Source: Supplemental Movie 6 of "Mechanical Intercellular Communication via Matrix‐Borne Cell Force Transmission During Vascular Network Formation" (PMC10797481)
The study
The authors place human umbilical vein endothelial cells on suspended mats of synthetic electrospun dextran methacrylate fibres, coated with the adhesive peptide RGD, and test how the mechanics of the fibres affect the way cells interact and assemble.

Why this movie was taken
To film calcium in cells patterned into lines, two hours after patterning. Cells were loaded with the calcium dye Cal520 AM (green, brighter when calcium inside the cell rises). Fibres are not listed as a displayed channel. Two conditions, each introduced by a title card: low stiffness (0.724 kPa) and high stiffness (19.7 kPa) matrices. No inhibitor is listed. Each is a confocal timelapse covering 10 min; the frame interval is not given. Scale bar 100 µm.

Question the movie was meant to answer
What does the calcium signal do over time in individual cells and along the lines, and does it differ between the two matrices?

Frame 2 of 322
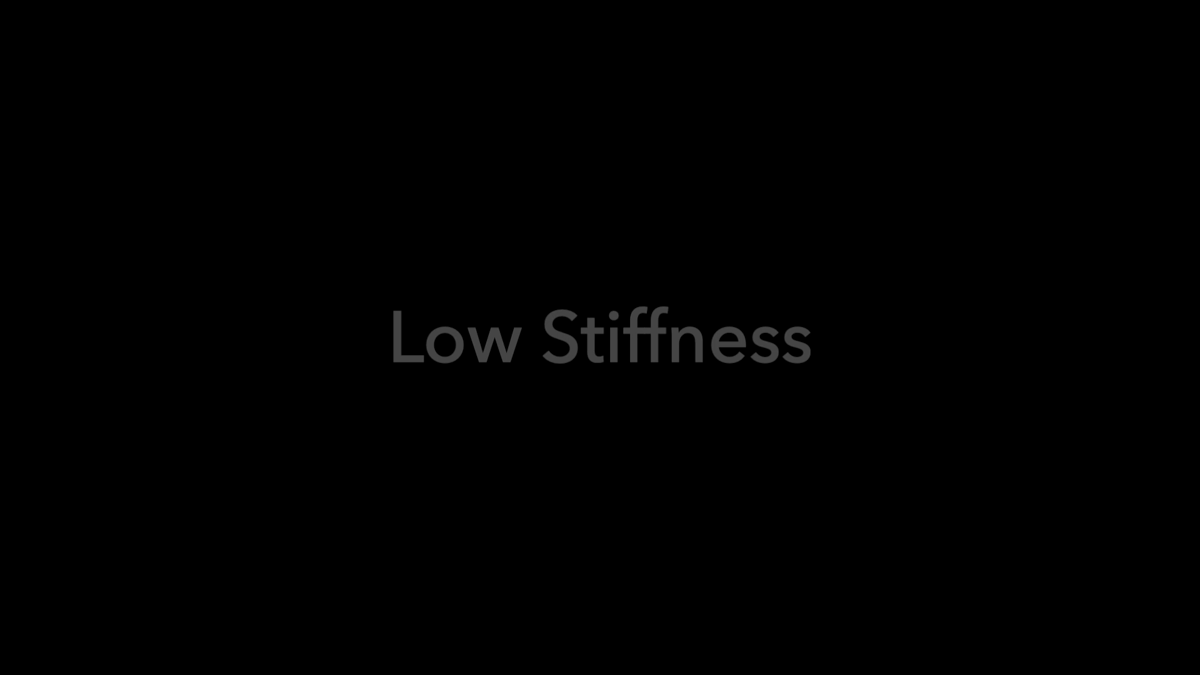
The system is human umbilical vein endothelial cells, set down in lines two hours earlier on suspended, RGD-coated dextran methacrylate fibres. The cells grip RGD through integrins and pull on it with actomyosin. On a soft mat (0.724 kPa here) those pulls can displace and gather fibres, so a neighbour may feel the tug through the matrix; on a 19.7 kPa mat the fibres should yield far less.

Calcium is one way a cell could register such a force. Endothelial cells generally keep cytosolic calcium near 100 nM by pumping it out or into the endoplasmic reticulum. Stretch-activated channels such as Piezo1 or TRPV4 can let it in, and IP3 receptors can release it from the store, giving transients that last seconds to minutes. Cal520 brightens with each rise. Transients could stay within single cells or pass to neighbours through gap junctions, released ATP or fibre tension, and the dye alone cannot separate these routes. The comparison asks whether soft, deformable fibres change how often cells fire and whether neighbours along a line fire together.

The cells' state is still unknown: this frame holds only the card announcing the low-stiffness condition, so no cell or calcium signal can yet be judged.

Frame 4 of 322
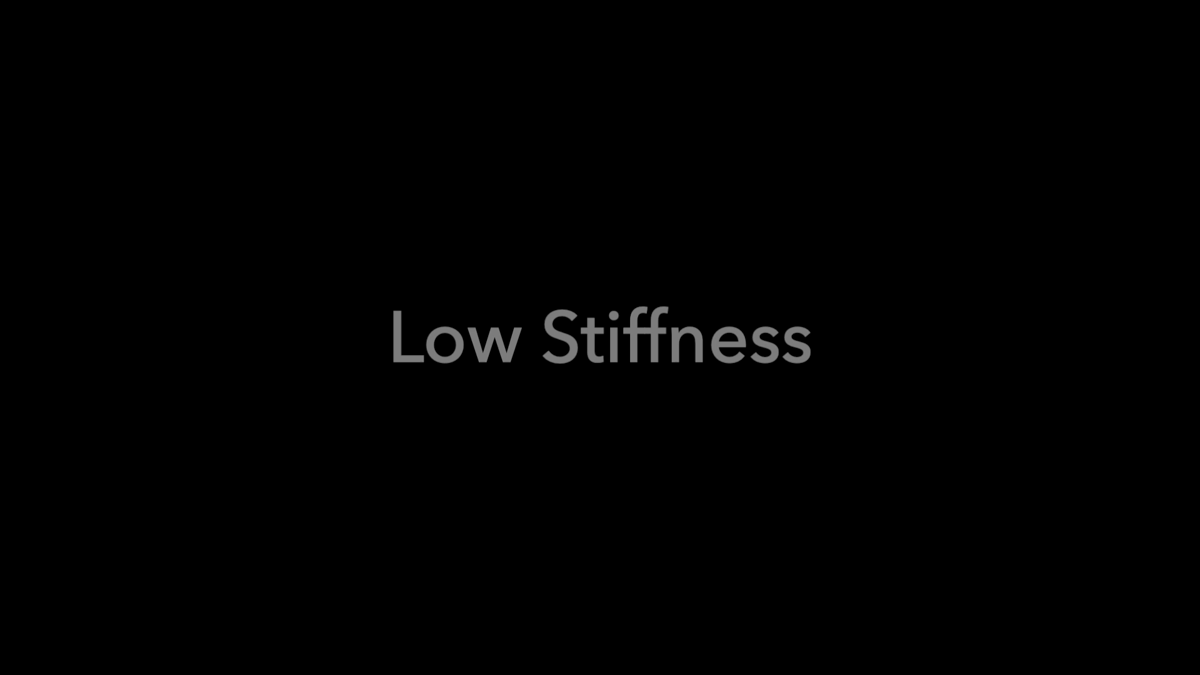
The endothelial cells on the soft fibres have not yet come into view, so nothing can be said about their calcium: the low-stiffness title card is still fading in, and its rising brightness is not Cal520 signal. The 10-minute recording has not visibly begun, so these frames tell us neither that the cells are quiet nor that they are active.

When the cells appear, their first image will give only a starting point. Cal520 reports with a single intensity, so a brighter cell could hold more calcium, more dye or simply more cytoplasm in the optical section. Only a rise and fall within the same cell would show a transient, and only repeated, ordered firing in neighbours would suggest that cells along a line are coupled.

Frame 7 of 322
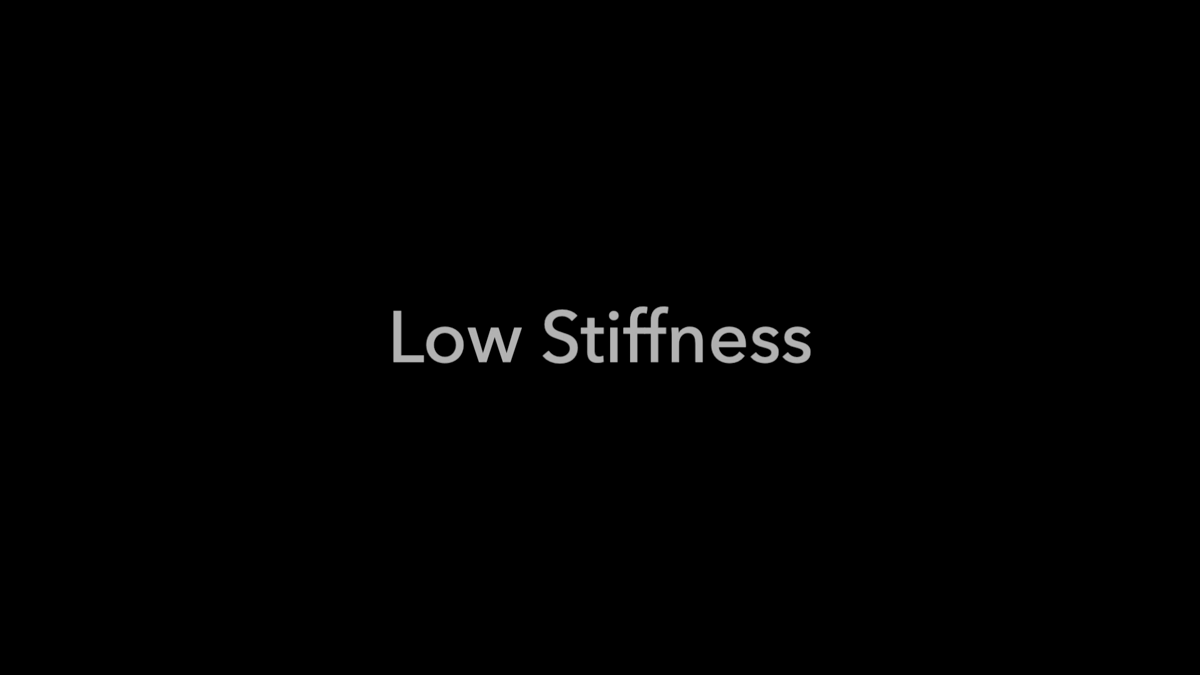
The endothelial cells on the soft fibres are still out of view, because the low-stiffness card continues to fade in with no cell or Cal520 signal behind it. This interval therefore adds nothing about their calcium, and it should not be counted as a quiet period within the 10-minute recording.

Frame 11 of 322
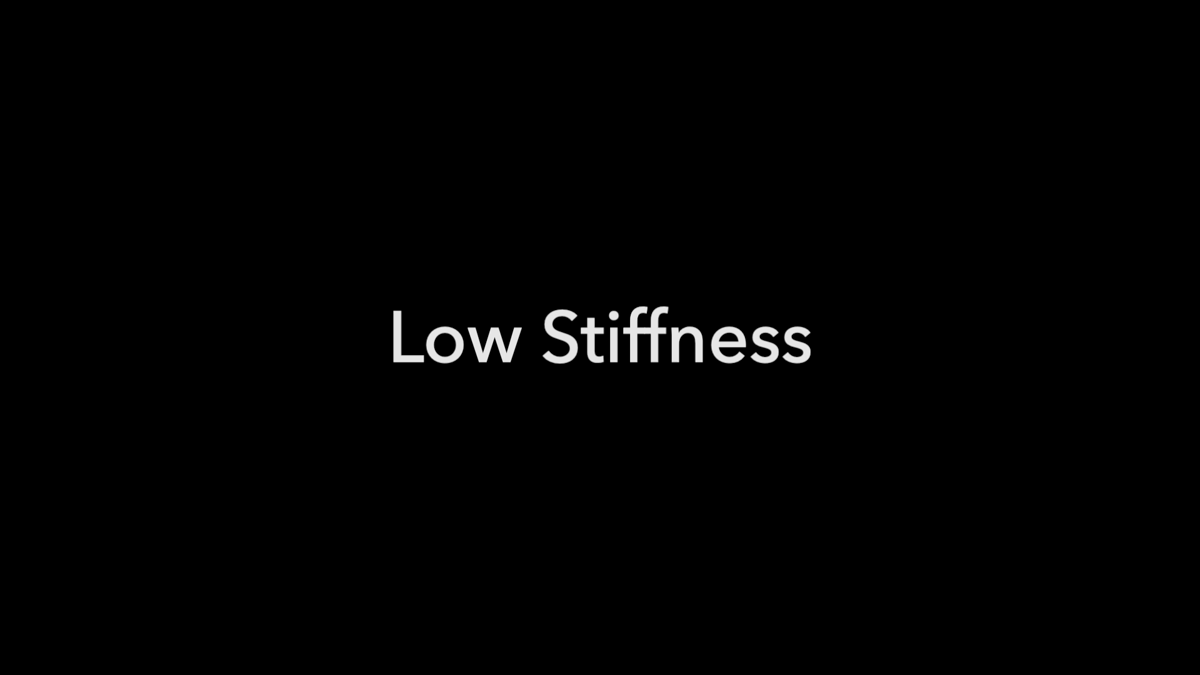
The endothelial cells on the soft fibres have still not appeared: only the low-stiffness card is shown, nearly at full brightness, with no Cal520 signal around it. Their resting calcium, their firing and any coupling along the lines therefore all remain unknown, and this stretch is not part of the 10-minute recording.

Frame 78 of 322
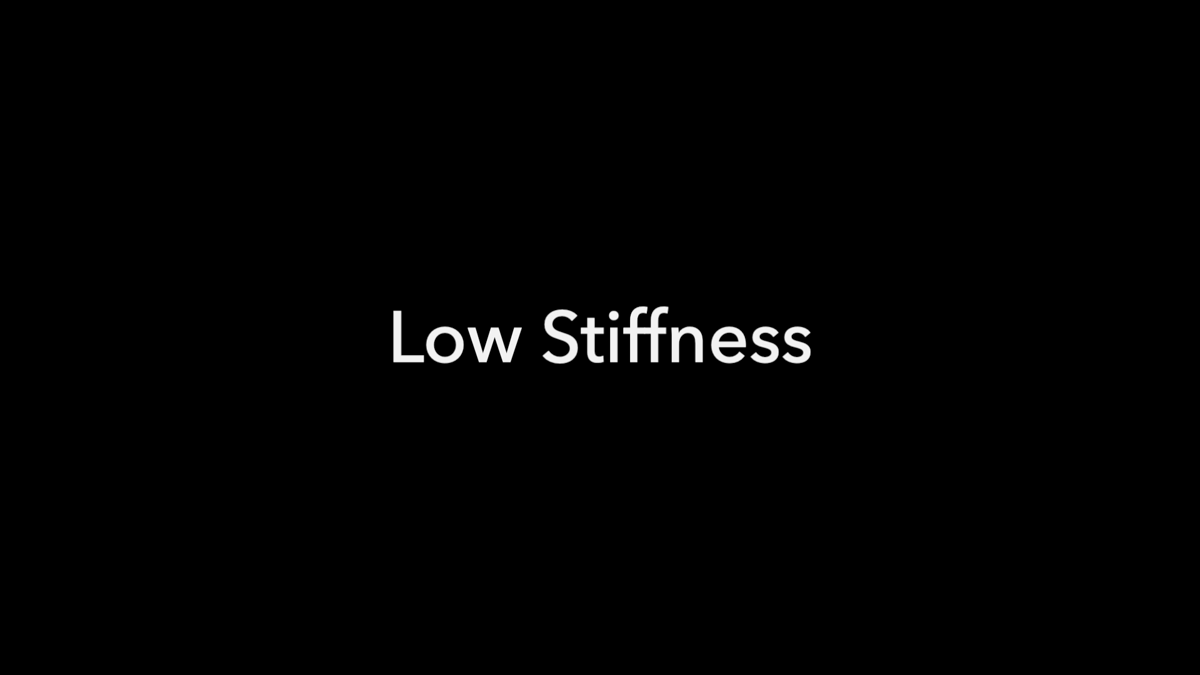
The endothelial cells on the soft fibres are still out of view, so this interval gives no evidence about their calcium. The low-stiffness card reached full brightness and has now dimmed very slightly, probably the start of its fade-out, and no Cal520 signal shows around it.

The long card does affect how later timing should be read. Nearly a quarter of the movie's frames have passed without any cells, so frame number cannot be converted directly into minutes of the 10-minute recording. The duration of any calcium transient, or the delay between neighbouring cells, will have to be judged from the cell frames alone. A gradual brightening as the cells first appear could also come from the fade between card and recording, and should not be taken as cells raising their calcium together.

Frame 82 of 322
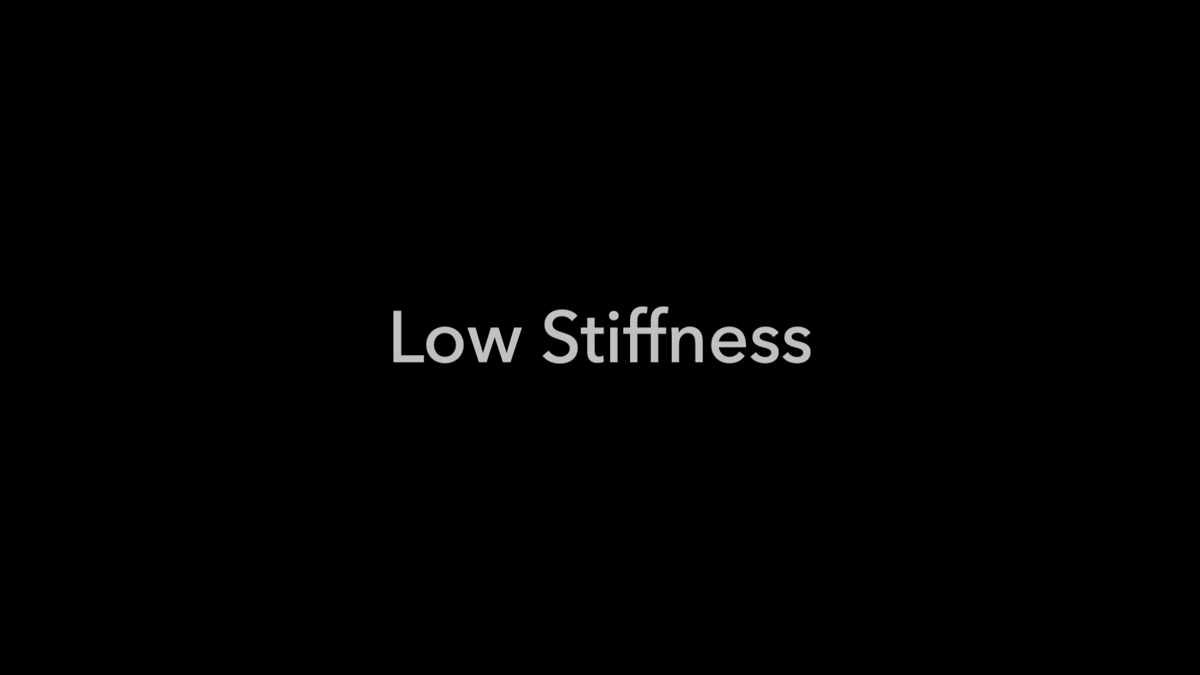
The endothelial cells on the soft fibres have still not come into view, so their calcium remains unknown. The low-stiffness card is now dimming steadily from frame to frame, which confirms the earlier guess that its fade-out had begun, and no Cal520 signal shows through behind it.

Because the surround stays dark while the card fades, the recording is not yet blended in at a visible level. That darkness says nothing about whether the cells are quiet, and the falling brightness is an editing step rather than calcium being cleared from the cytosol.

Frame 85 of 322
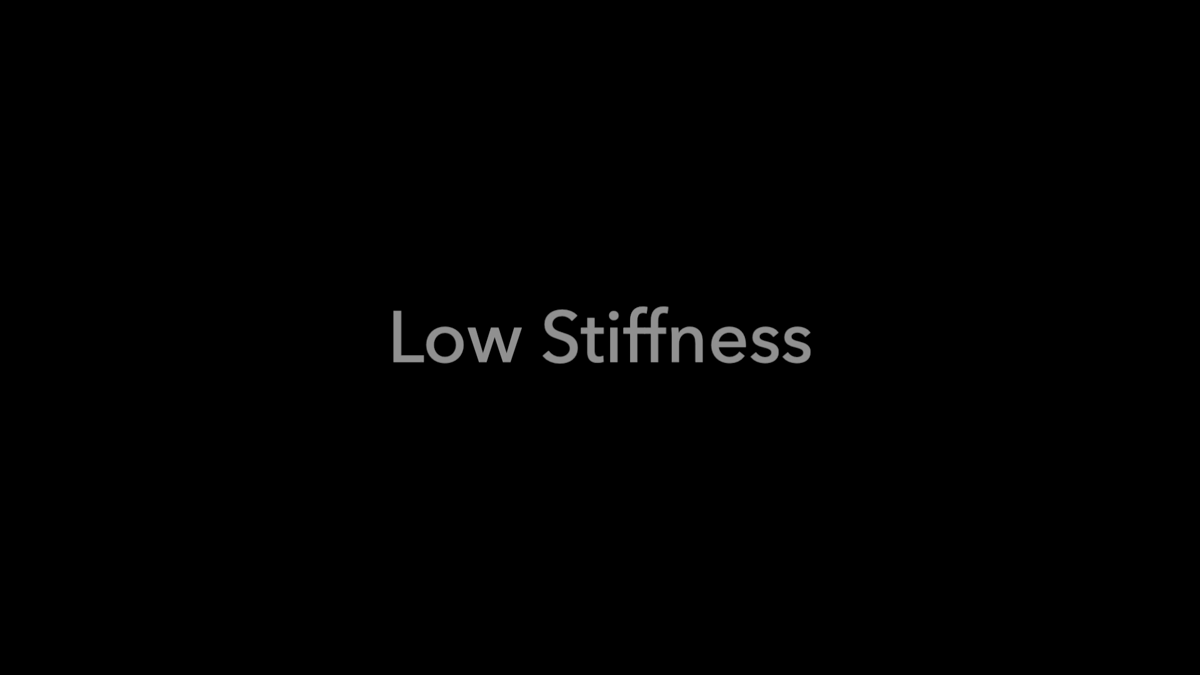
The endothelial cells on the soft fibres are still hidden, and their calcium cannot be judged: the low-stiffness card keeps fading at an even rate, with no Cal520 signal emerging around it. Nothing here counts as part of the 10-minute recording, and nothing so far supports or weakens the idea that deformable fibres let cells along a line fire together.

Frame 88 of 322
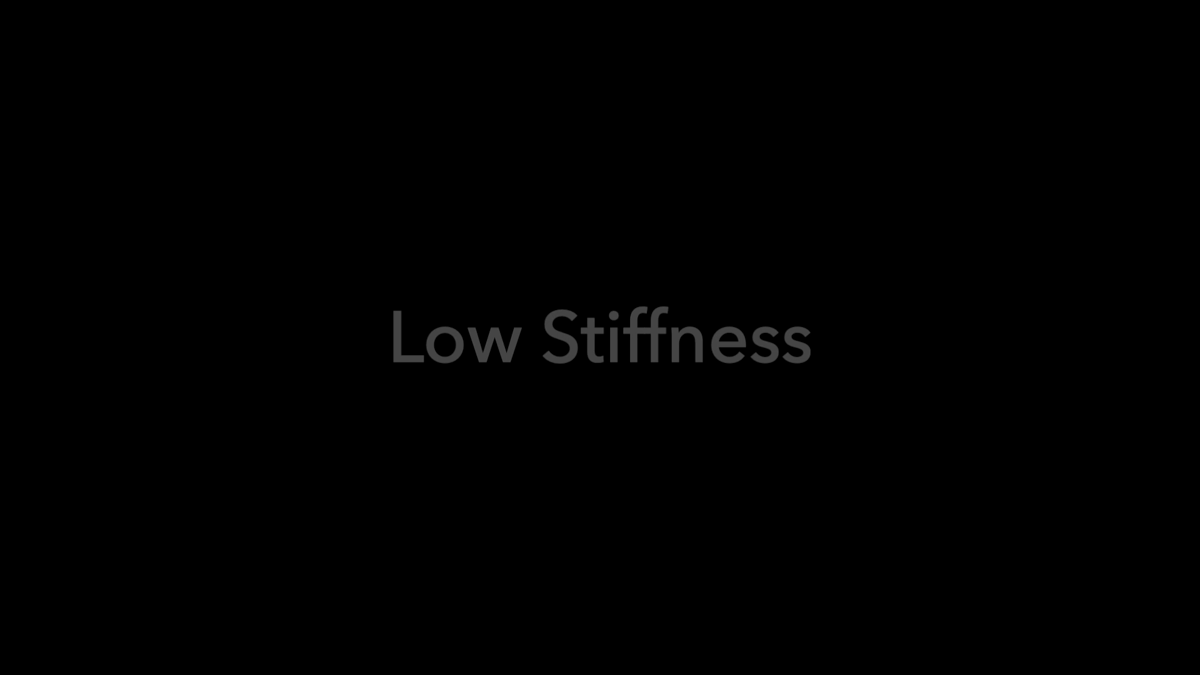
The endothelial cells on the soft fibres remain out of view, so this interval tells us nothing about their resting calcium, their firing or any coupling along the lines. The low-stiffness card has dimmed to a faint remnant, and no Cal520 signal has emerged around it. Because the card is nearly gone while the surround is still dark, the movie probably fades to black before the cells are shown, rather than blending card and recording together. Either way, the first fully exposed cell frame, not this one, should serve as the baseline for each cell's calcium.

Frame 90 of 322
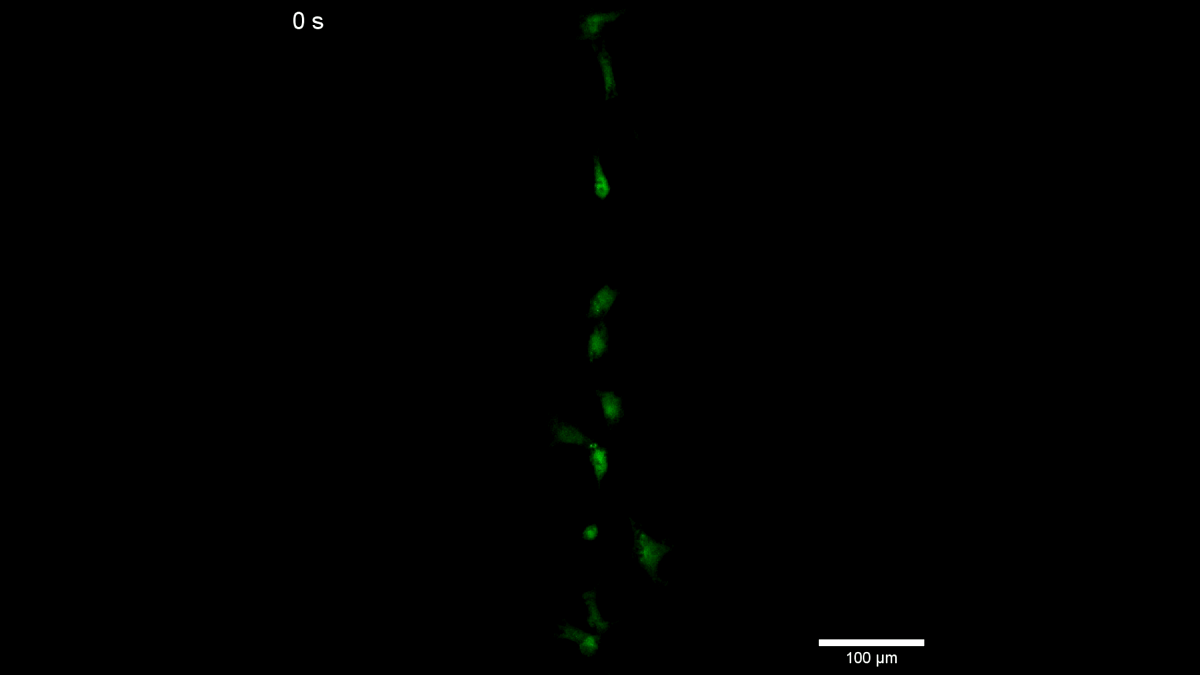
The endothelial cells on the soft fibres are now in view at 0 s, about a dozen in a loose single file; this image is a starting point for each cell's calcium, not proof that any of them is at rest. Two hours after patterning, many are spreading on RGD: several are elongated or tapered, and one beside the line has a broad, pointed outline, while a small round cell has probably barely spread or is in poor health. Cal520 is modest in every cell and somewhat brighter in compact ones, which could reflect thickness or dye loading as much as calcium.

The spacing limits how signals could travel. A few cells appear to touch, including a dim cell whose tip meets a brighter one, so gap junctions are possible there. Elsewhere, gaps reach roughly 80 µm; unless unseen thin processes bridge them, coupling would need released ATP or fibre tension. The on-screen clock now allows transients to be timed directly.

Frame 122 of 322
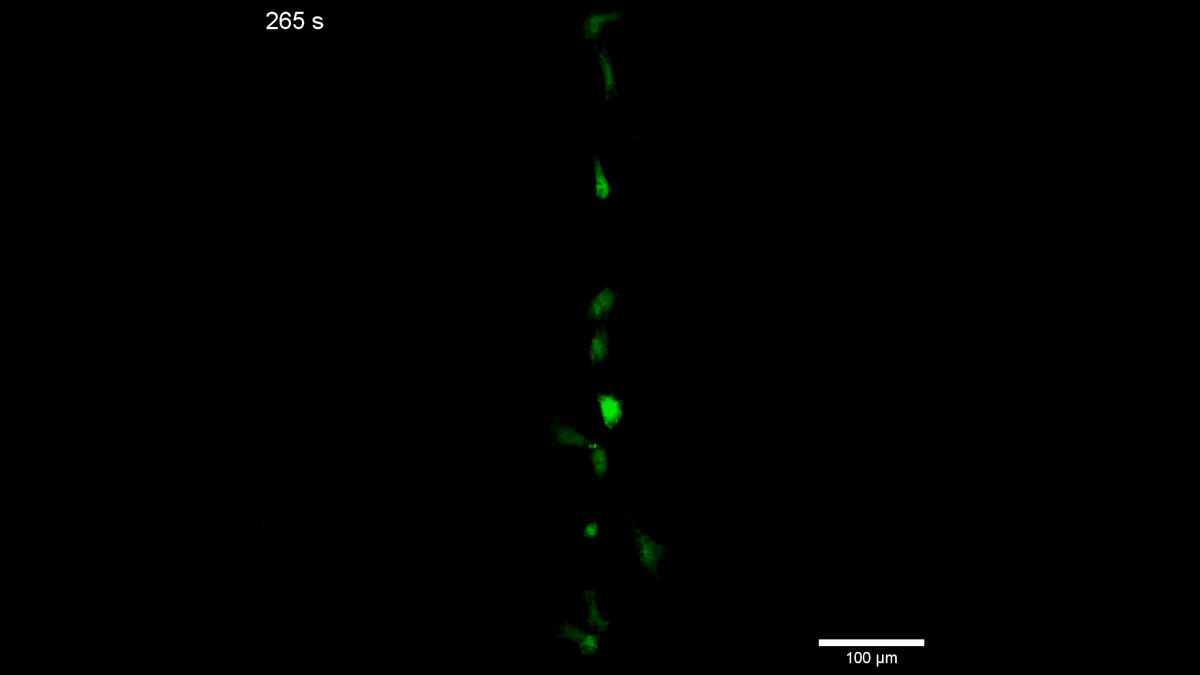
Endothelial cells on the soft fibres are firing repeated calcium transients, at least five of about 13 within 265 s. Two midline neighbours peak together at 25 s, each roughly 2.6 times its resting level, and recover by about 80 s; the upper fires again at 175 s and the lower climbs slowly to a second peak near 265 s. The tapered cell farther up peaks near 15, 115 and 260 s, about doubling at 115 s, while the compact cell just below the pair starts raised, falls by 25 s and nearly doubles again at 100 s. These rises fill whole cells while others stay steady, so calcium fits better than focus. The lower midline cell's first rise took under 10 s, suggesting store release through IP3 receptors, perhaps with stretch-activated entry; its second took about a minute, so influx or slower release may have built it.

Most cells keep separate schedules, with one partial exception. The cell abutting the top of the upper midline cell flashes at 15 s and again near 165 s, each time within about 10 s of that neighbour's peak, as gap junctions, ATP or shared tension could produce; but it also flashes alone near 235 s. The lower midline cell, 20–30 µm away, joined only the first of these bursts. It also shows pointed processes at its first peak and a shorter, rounder outline at its second, about a fifth smaller at similar displayed brightness, so it has probably retracted, though clipped brightness limits that comparison.

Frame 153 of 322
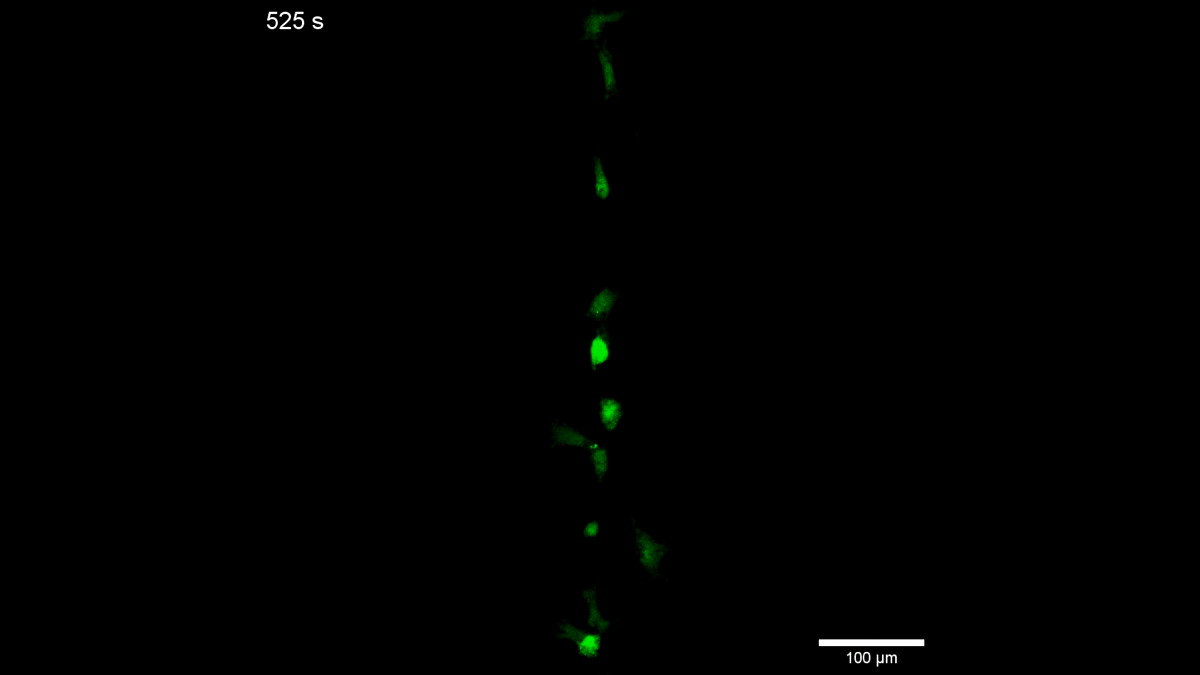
The soft-fibre cells keep firing, mostly each on its own schedule. The lower midline cell is still high at 305 s, falls partway by 350–390 s, surges again near 440 s and declines without returning to its earlier resting level. So the earlier recovery within about a minute does not hold for every transient. A repeat after roughly 165 s fits store release, partial clearance and refilling, though stretch-activated entry could contribute. The tapered cell and the compact cell below the midline pair also still fire, but their later rises stay below 1.5-fold, so their activity is weakening.

A compact cell in the lowest cluster rises about 1.5-fold near 375 s, recovers partly, then jumps to about 2.3-fold by 475 s and stays raised at 525 s with a lumpy edge. The cells touching it stay dim, so contact alone does not pass the signal on. The upper midline cell fires strongly at 525 s, nearly threefold, with its lower neighbour only moderately raised and the cell abutting its top unchanged, so that pair's earlier joint firing is not obligatory. Its bright body is about as large as when it fired before and only slightly rounder, so this transient brings no clear contraction.

